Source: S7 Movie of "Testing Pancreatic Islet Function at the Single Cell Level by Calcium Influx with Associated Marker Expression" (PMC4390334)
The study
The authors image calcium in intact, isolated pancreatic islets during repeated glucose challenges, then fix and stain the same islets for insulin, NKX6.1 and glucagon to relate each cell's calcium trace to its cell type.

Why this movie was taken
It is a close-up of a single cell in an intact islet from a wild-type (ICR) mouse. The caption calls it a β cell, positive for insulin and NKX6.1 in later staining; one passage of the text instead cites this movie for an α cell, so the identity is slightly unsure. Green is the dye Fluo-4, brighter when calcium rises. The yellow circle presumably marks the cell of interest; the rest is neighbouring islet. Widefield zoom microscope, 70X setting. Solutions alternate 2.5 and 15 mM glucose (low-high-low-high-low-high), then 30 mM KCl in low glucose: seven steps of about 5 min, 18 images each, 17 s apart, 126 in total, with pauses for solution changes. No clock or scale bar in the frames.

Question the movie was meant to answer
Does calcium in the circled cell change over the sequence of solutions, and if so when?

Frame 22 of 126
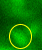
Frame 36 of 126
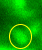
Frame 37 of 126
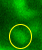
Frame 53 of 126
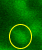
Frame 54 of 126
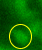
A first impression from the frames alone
Shared image-to-image wavering appears only in high glucose. Seen: on the glucose plateaus the signals dip and recover together by several per cent, with amplitudes that differ between cells, against about 1% in low glucose and no obvious wavering in KCl. Inference: fast coupled β cell oscillations are probably being aliased by 17 s sampling. The loss under KCl fits a membrane that can no longer oscillate, but saturation could also hide it. Brief focus changes would scale with brightness and remain an alternative.

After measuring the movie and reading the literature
Islet signal flickers together only in high glucose
In one mouse islet kept in high sugar, the calcium signal across the field dips and recovers together from one image to the next, most where the tissue responds most to sugar; this is probably the well-known shared calcium oscillation of beta cells, photographed too slowly to show its rhythm.

β cells are electrically coupled and in stimulating glucose their calcium oscillates together (PMC3554663, PMC10803032). Are the small dips on this movie's plateaus that rhythm or an imaging fault? No dye control, fast recording, coupling blocker or z-stack exists, so the mechanism stays untested.

The dips are real. In this one islet they occur on 3 of 3 glucose plateaus; at eight dip frames 24 or 25 of 25 tiles fell together. Regions correlate at 0.82-0.89 in 15 mM glucose, and at 0.22 or less in low glucose and KCl. Shared waver is 3-5% on the plateaus against 0.3-0.5% elsewhere, so "only" means a 6-10 fold difference, not none. Saturation does not explain the quiet KCl step.

The low-glucose control has two steps, not three: frames 37-54 copy frames 1-18 down to fine noise, in S7 and S6. The published trace S2B appears to repeat likewise.

The best evidence for calcium comes from S6, another region of the same islet. How much a pixel dips follows how strongly it responded to glucose on a different plateau, in 6 of 6 pairings (r 0.53-0.77), also after removing brightness (0.47-0.78). A lamp would not do that. Simulated blur barely changes mean brightness, while the real dips lower it by several per cent.

Several results do not help. The α-cell region dips in 7 of 8 events, so it is no clean negative. Relative sharpness moves opposite to brightness, and on two plateaus larger brightness steps go with more structural change; a true z shift remains possible. Neighbouring human islets partly agree on one plateau (r up to 0.81) though they oppose on another (-0.67). The circled cell, corrected for its surround, is no more correlated with its neighbour than in low glucose or KCl. Field-wide synchrony is shown; cell-to-cell synchrony is not.

Repeats are limited: one human islet clearly, a second with a mixed result, and none in a db/db crop that is a poor negative.

The likeliest cause is coordinated calcium oscillation. Reported fast rates of 2-7 per minute cannot be resolved at 17 s, so aliasing is plausible but unproven; slow oscillations also occur in CD-1 islets. S4A confirms the circled cell as β. The paper mentions oscillations only in its longer challenge, although S2B and Fig 2G plot the notches. The phenomenon is ordinary islet physiology; the copied frames are the more useful by-product.

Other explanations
Lamp or exposure flicker, 4%. For: all tiles fall together; in S7 alone lamp scaling fits a dip as well as calcium (R2 0.46 vs 0.47, frame 25); in S9 some islets agree on the first plateau (upper vs top-right r 0.81, upper vs bottom-right 0.79). Against: only 0.3-0.5% in low and KCl; graded by glucose response after brightness control; S9 upper vs lower islet r -0.67 on the third plateau. 
Focus change, 7%. For: relative sharpness moves opposite to brightness (r -0.91, -0.76, -0.94); structure loss goes with larger brightness steps on the second and third plateaus (r 0.52, 0.62; -0.23 on the first); one first-plateau frame pair drops to structure r 0.888. Against: simulated blur changes the mean by <1%; mean and absolute gradient fall together in S7 (r 0.93, 0.82, 0.99); adjacent-frame structure on plateaus (0.976, 0.983, 0.983) equals low glucose (0.980, 0.977). But that test is insensitive to mild blur (0.984 to 0.976 at sigma 1.5), and a z shift through thick tissue is not modelled. 
Movement, 1%: 0.03-0.08 px per frame, 0.03-0.04 in low and KCl. 
Haze from neighbours gives the circled cell its dips, not excluded: cell minus surround wavers 8.0 counts on the first plateau, 1.9 and 4.9 on the others, against 2.4 in low glucose; its correlation with neighbour minus surround (0.75, 0.66, 0.53) is no higher than in low glucose (0.73) or KCl (0.69), because the surround is shared. Cell-to-cell synchrony is therefore not shown; field-level synchrony is.

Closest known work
Nearest: PMC3554663 (opened, passages): mouse slices at 12 mM glucose, synchronous fast oscillations on a sustained plateau in 124 of 178 cells; cites 2-7 per min and 1-2 s lags in fresh isolated islets. Same: shared oscillation on a glucose plateau. Differs: resolved at 2 s, slices, confocal. Periods of about 9-30 s are below the 34 s resolvable at 17 s sampling. PMC2793028 (opened, passages): isolated islets from 9 CD-1 mice (ICR-related, established knowledge) oscillate at 11 and 15 mM, some fast, most slow, so slow oscillation is also possible in this stock. PMC3855743 (opened, passages): calcium and voltage bursts in phase. PMC10803032 (opened, passages): reducing Cx36 reduces synchrony. PMC8021717, PMC13456486, PMC11820133, PMC8289414, PMC9274093 seen in search only. Left as new: nothing biological; only that 17 s widefield data retain a trace of it.

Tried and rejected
Saturation as cause of quiet KCl. Per-frame lamp/blur/shift regression in S7: does not discriminate. α cell as a clean negative control: dropped, 7 of 8 dips. Same-plateau activation map: replaced by cross-plateau maps with brightness control. Cell-minus-surround correlation as proof of cell synchrony: dropped, equally high in low glucose and KCl. Lag-1 alternation as evidence for aliasing: built into the second difference. Empty background in S6: too dim (about 12 counts). Copied blocks as replicates: S7 and S6 frames 37-54 = 1-18; S9 55-72 match 19-36 (difference 1.5-1.7 against 6.2 between adjacent frames), S9 3-10 match 11-18 (0.14) and 83-90 (about 3). Search for undersampled islet oscillations: nothing specific.

